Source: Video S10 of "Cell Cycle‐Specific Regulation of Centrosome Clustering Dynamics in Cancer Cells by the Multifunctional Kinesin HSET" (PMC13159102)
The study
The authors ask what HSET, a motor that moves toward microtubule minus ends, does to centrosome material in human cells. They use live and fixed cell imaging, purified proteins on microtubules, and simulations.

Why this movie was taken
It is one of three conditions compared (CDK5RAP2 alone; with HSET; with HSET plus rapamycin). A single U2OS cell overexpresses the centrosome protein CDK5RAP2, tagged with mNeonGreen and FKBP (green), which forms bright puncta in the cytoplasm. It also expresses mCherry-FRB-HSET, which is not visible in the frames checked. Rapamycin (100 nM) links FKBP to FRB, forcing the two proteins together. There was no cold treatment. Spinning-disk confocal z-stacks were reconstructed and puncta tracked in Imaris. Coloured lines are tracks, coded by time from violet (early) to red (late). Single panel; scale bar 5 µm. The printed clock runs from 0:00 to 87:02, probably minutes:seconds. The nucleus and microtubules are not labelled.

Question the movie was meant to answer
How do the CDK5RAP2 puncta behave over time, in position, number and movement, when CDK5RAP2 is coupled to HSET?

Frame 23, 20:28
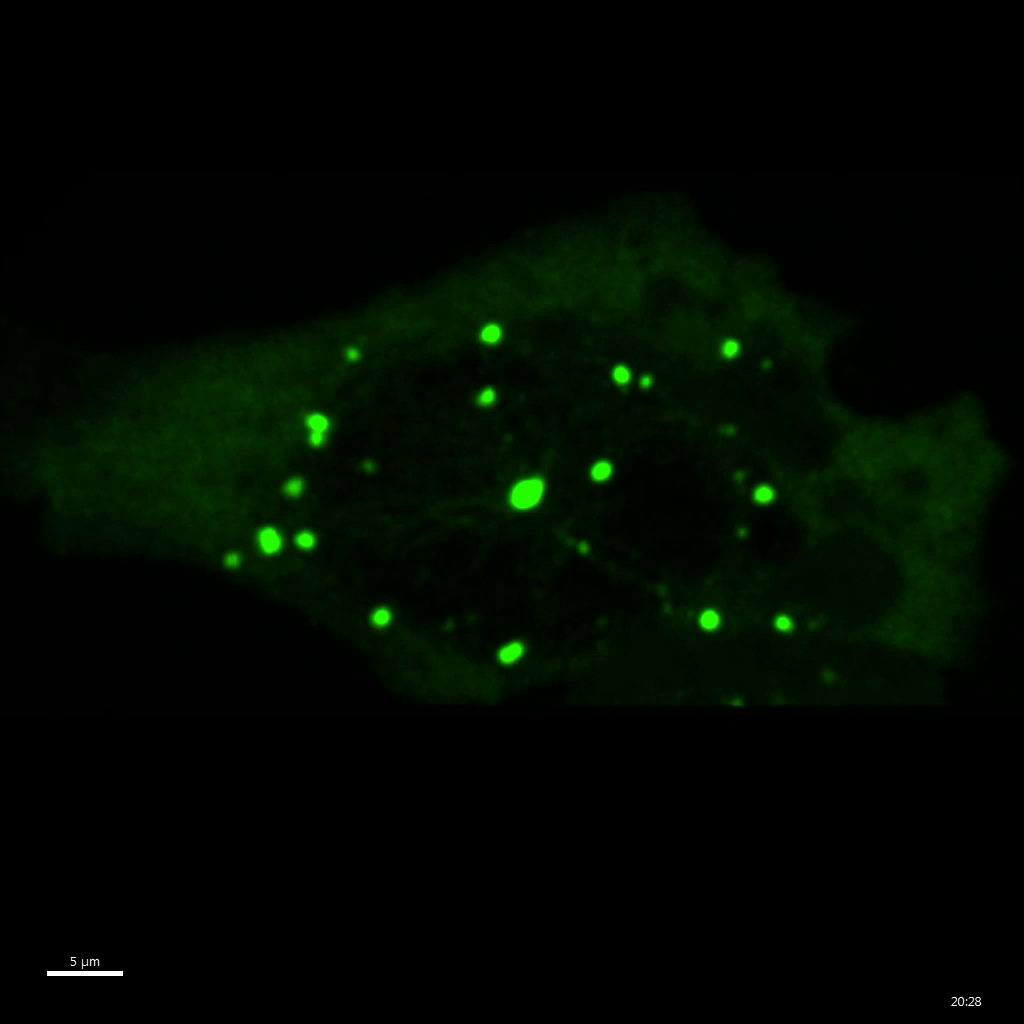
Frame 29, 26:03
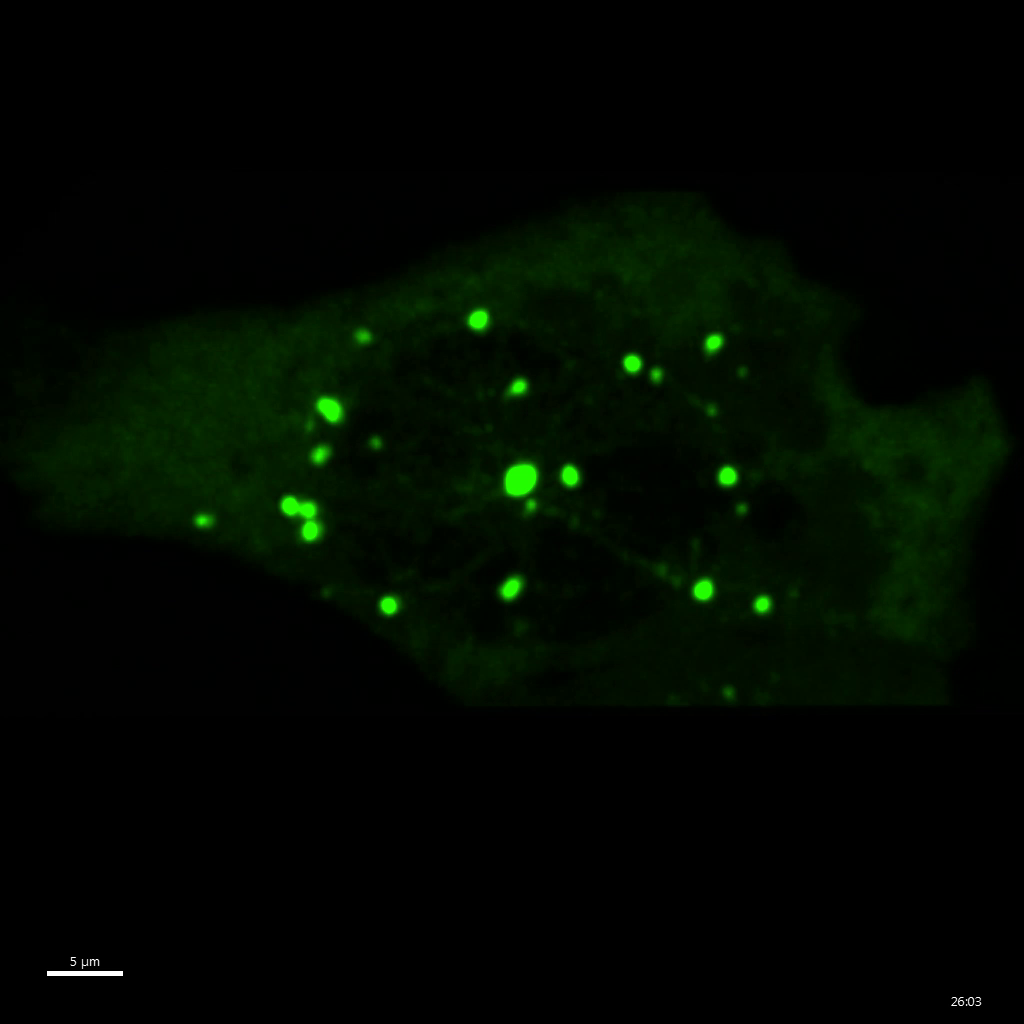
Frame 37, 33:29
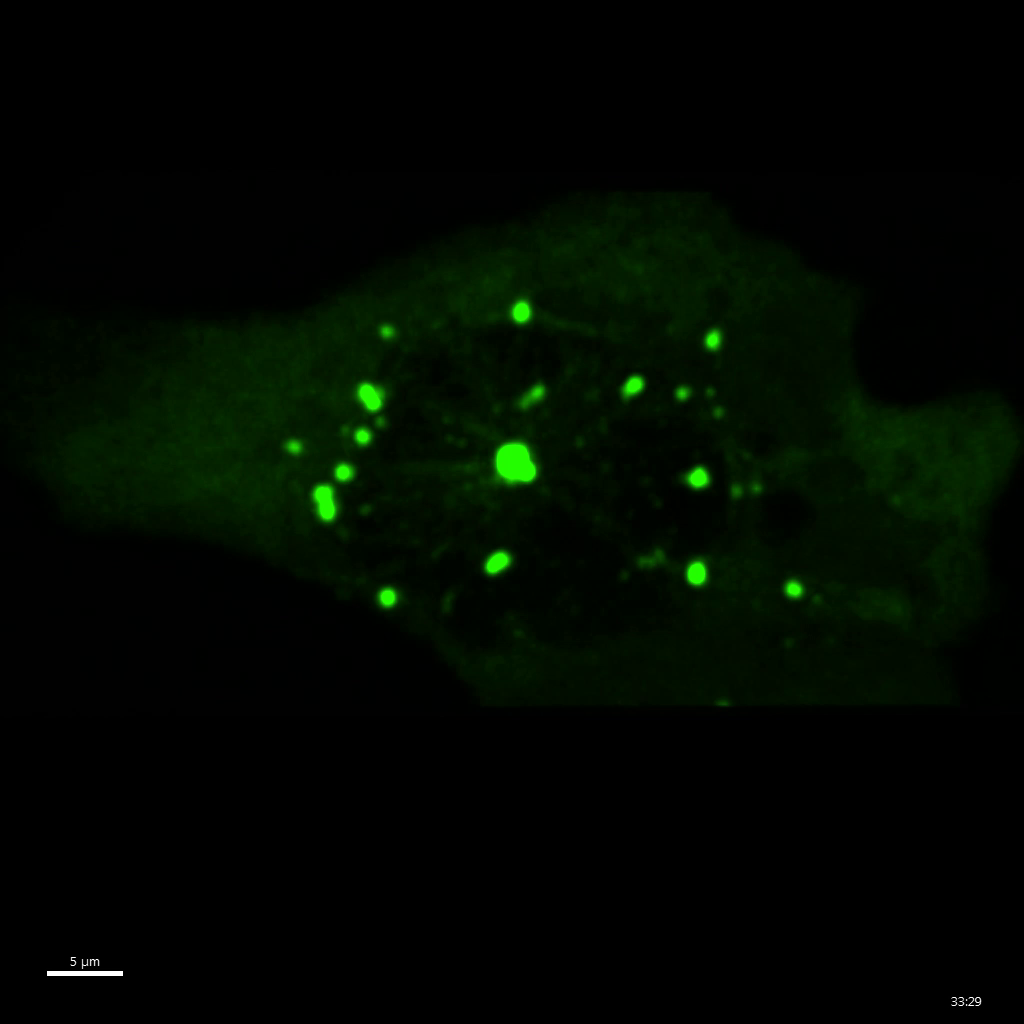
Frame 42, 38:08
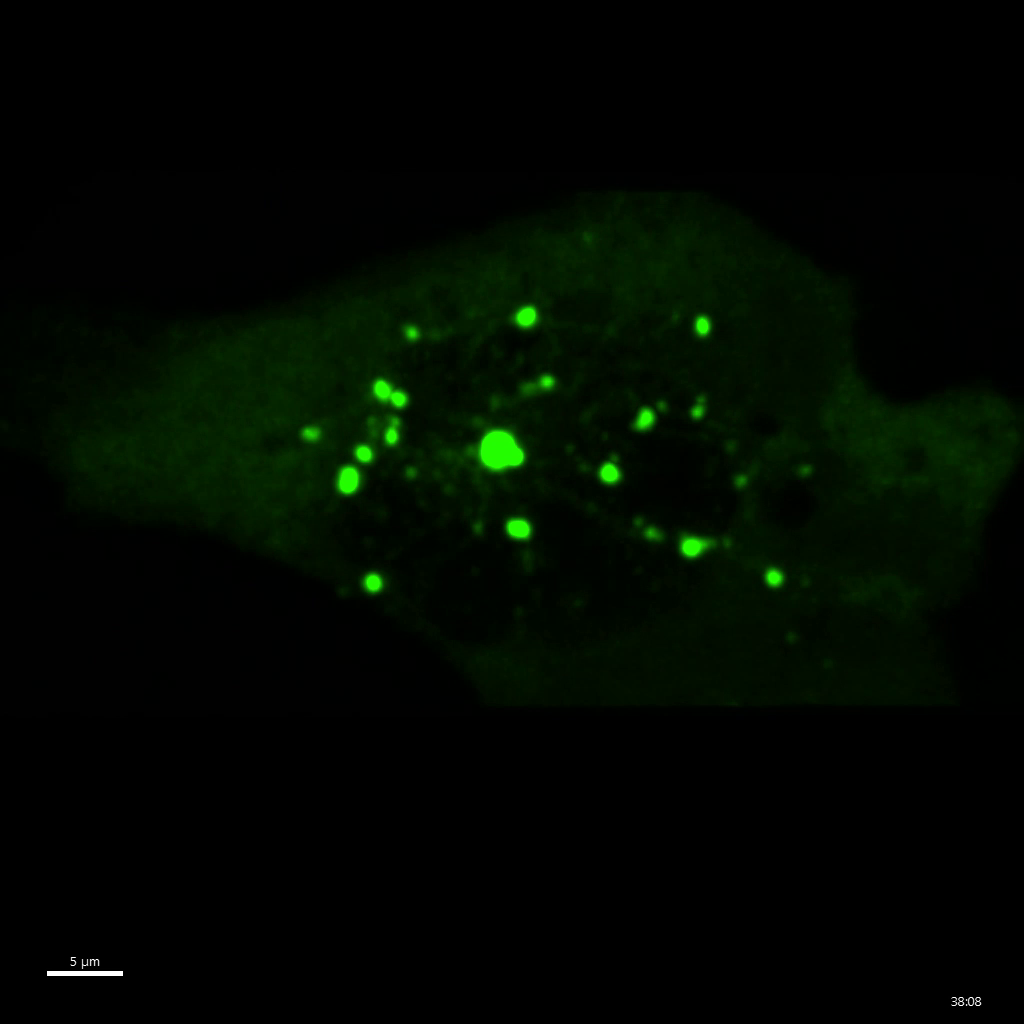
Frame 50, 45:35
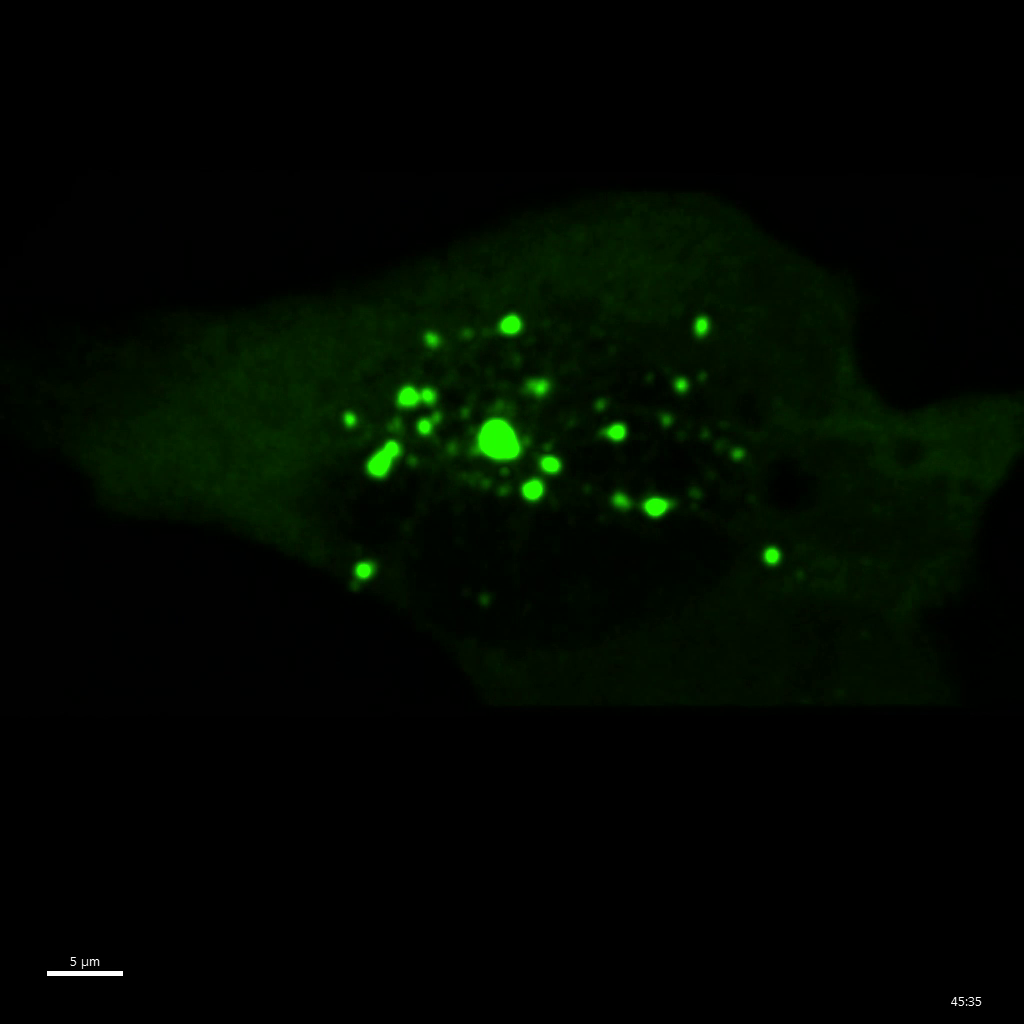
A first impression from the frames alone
Threads give way to a cloud of tiny CDK5RAP2 specks, as if a coating on microtubules breaks into beads. Seen: faint continuous threads radiate from the hub at about 16-35 min, one carrying small beads. By about 36-50 min many tiny dim specks surround the hub where few or none were visible at 0:00. By about 55-70 min both threads and specks are mostly gone and the hub is larger. Known from other work: condensed protein films on microtubules, such as TPX2, can break into regularly spaced droplets. Inference: CDK5RAP2, with or without linked HSET, may coat microtubules, bead up, and then be hauled in as a diffuse stream. This would be a second route of hub growth beside docking of large puncta. Alternatives are new assembly from the soluble pool, fragments shed by puncta, or specks entering the reconstructed depth.

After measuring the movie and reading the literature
Centrosome protein threads, then specks, near hub
In one cell where a centrosome protein is tied to a motor, faint threads and then tiny specks of it appear around a growing central clump, and one thread was seen to shorten into a single bead, but nothing shows that threads in general turn into the specks.

The parts that would make this finding strong could not be run or came out negative. This cell has no microtubule dye and no visible HSET, and sampling is once per 56 s. Specks are not regularly spaced (median neighbour distance 1.37 µm against 1.54 µm for random). Later specks sit on earlier threads in 1 of 7 comparisons, before any correction. Over the nucleus, where threads do disappear, specks do not take their place (1-5 per frame).

What is seen, in one cell: faint threads run from the hub from about frame 20, clearest at frames 29-41, and small dim specks crowd the hub from about frame 38 to 60. Nearer the hub the two overlap in time. The whole-cell speck count rises less than the near-hub count, 19 to 33, so some specks simply moved inward.

One event resembles the proposed conversion. A faint thread between two puncta becomes a rod and then one bead, its half-width falling from 1.8 to 0.8 µm while its peak doubles. Signal in the strip also rises and a thread is present again later, so material was added; it is not a closed contraction.

One of three other movies opened, and the only other rapamycin movie, supports a microtubule coat. In Video 7 green filaments overlie labelled microtubules, and the green-to-tubulin slope is higher near the hub than far away at later frames, though correlations are low and the order is reversed in the first frame. An arc of coated filaments becomes lumpy and merges into masses rather than leaving beads. The two movies without rapamycin show no threads over the nucleus, but differ in view, and their cytoplasm is untestable. Dependence on rapamycin or HSET is therefore untested.

A second growth route is not shown. The hub gained about 14% during the speck rise and several-fold later, mostly in jumps that fit docking. Before frame 36, however, 455 of 754 pixels came in small steps, so slow accretion is not excluded.

The preferred account, a weak CDK5RAP2-HSET coat on microtubules plus inward-moving small condensates, is about 45% likely; focus or depth shift and shedding from puncta remain serious rivals. The source paper shows microtubule-bound, moving, fusing and splitting condensates in vitro, but the figures and passages read do not mention in-cell threads. TPX2 condensing on microtubules is the nearest kind elsewhere. What is left as new is two cells with threads and one bead.

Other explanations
(a) Regular break-up of a continuous film (Plateau-Rayleigh type): for, the thread with swellings at f40-42; against, spacing close to random, one bead rather than a row, about 94% immobile puncta in the paper; about 0.08. (b) Specks shed or drawn from large puncta: for, elongated puncta with necks at f36-46 and splitting on microtubules in vitro; against, many specks have no visible parent; about 0.17. (c) Threads and specks entering the reconstructed depth as hub and nucleus slide past each other: for, the dark zone shifts and background near the hub rises 12 to 22, and specks do not replace threads over the nucleus; against, the in-place thread-to-rod-to-bead sequence; about 0.20. (d) Noise, compression or bleaching alone: against, threads persist over several distinct frames; about 0.03. (e) Dynein-carried CDK5RAP2 particles: for, known at about 0.5 µm/s; against, the paper says a dynein inhibitor did not alter foci dynamics, but specks were not examined; 56 s sampling cannot decide; about 0.07.

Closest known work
Nearest opened: PMC13159102 (source): same two proteins with moving, fusing and splitting spots on microtubules in vitro; left as new, only the in-cell threads (2 rapamycin cells, microtubule-matched in 1) and 1 thread-to-bead event. PMC6959270 (opened, passages): TPX2-tubulin co-condenses along microtubules and forms puncta there, citing a Plateau-Rayleigh simulation; different protein, in vitro and extract. PMC3714271 (opened, passages): GFP-CDK5RAP2 particles move along microtubules into centrosomes at about 0.5 µm/s, associated with dynein; no threads in the passages read. PMC6037785 (opened, passages): HSET-tubulin clusters become processive and form asters; no CDK5RAP2 in the passages read. PMC9307276 (abstract only, not opened): interphase PCM self-clusters by dynein. The hydrodynamic TPX2 film break-up paper did not appear in two searches.

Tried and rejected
Hub tracking from a wrong start was redone; a crop that missed the upper-left thread in a check. MAD-normalised control counts were unusable for Video 9 because the mask took in empty background, and in whole-cell counts the main movie showed no rise in line pixels (835 at f1, 956 at f47). Planted-thread tests: over the nucleus in Videos 8 and 9, 0 lines found and about 650-805 px recovered when planted, but planted threads had amplitude 12 and those nuclei lack the thin cytoplasm layer seen in the main movie; no planted specks were tested, so speck absence is untested. Control cytoplasm gave 1000-6700 line px and 28-191 spots without planting (main f40: 237 and 8), so neither threads nor specks can be called absent there. Spacing and specks-on-threads were essentially negative. A check stopped part-way; its printed results are used, the rest rerun in a check.

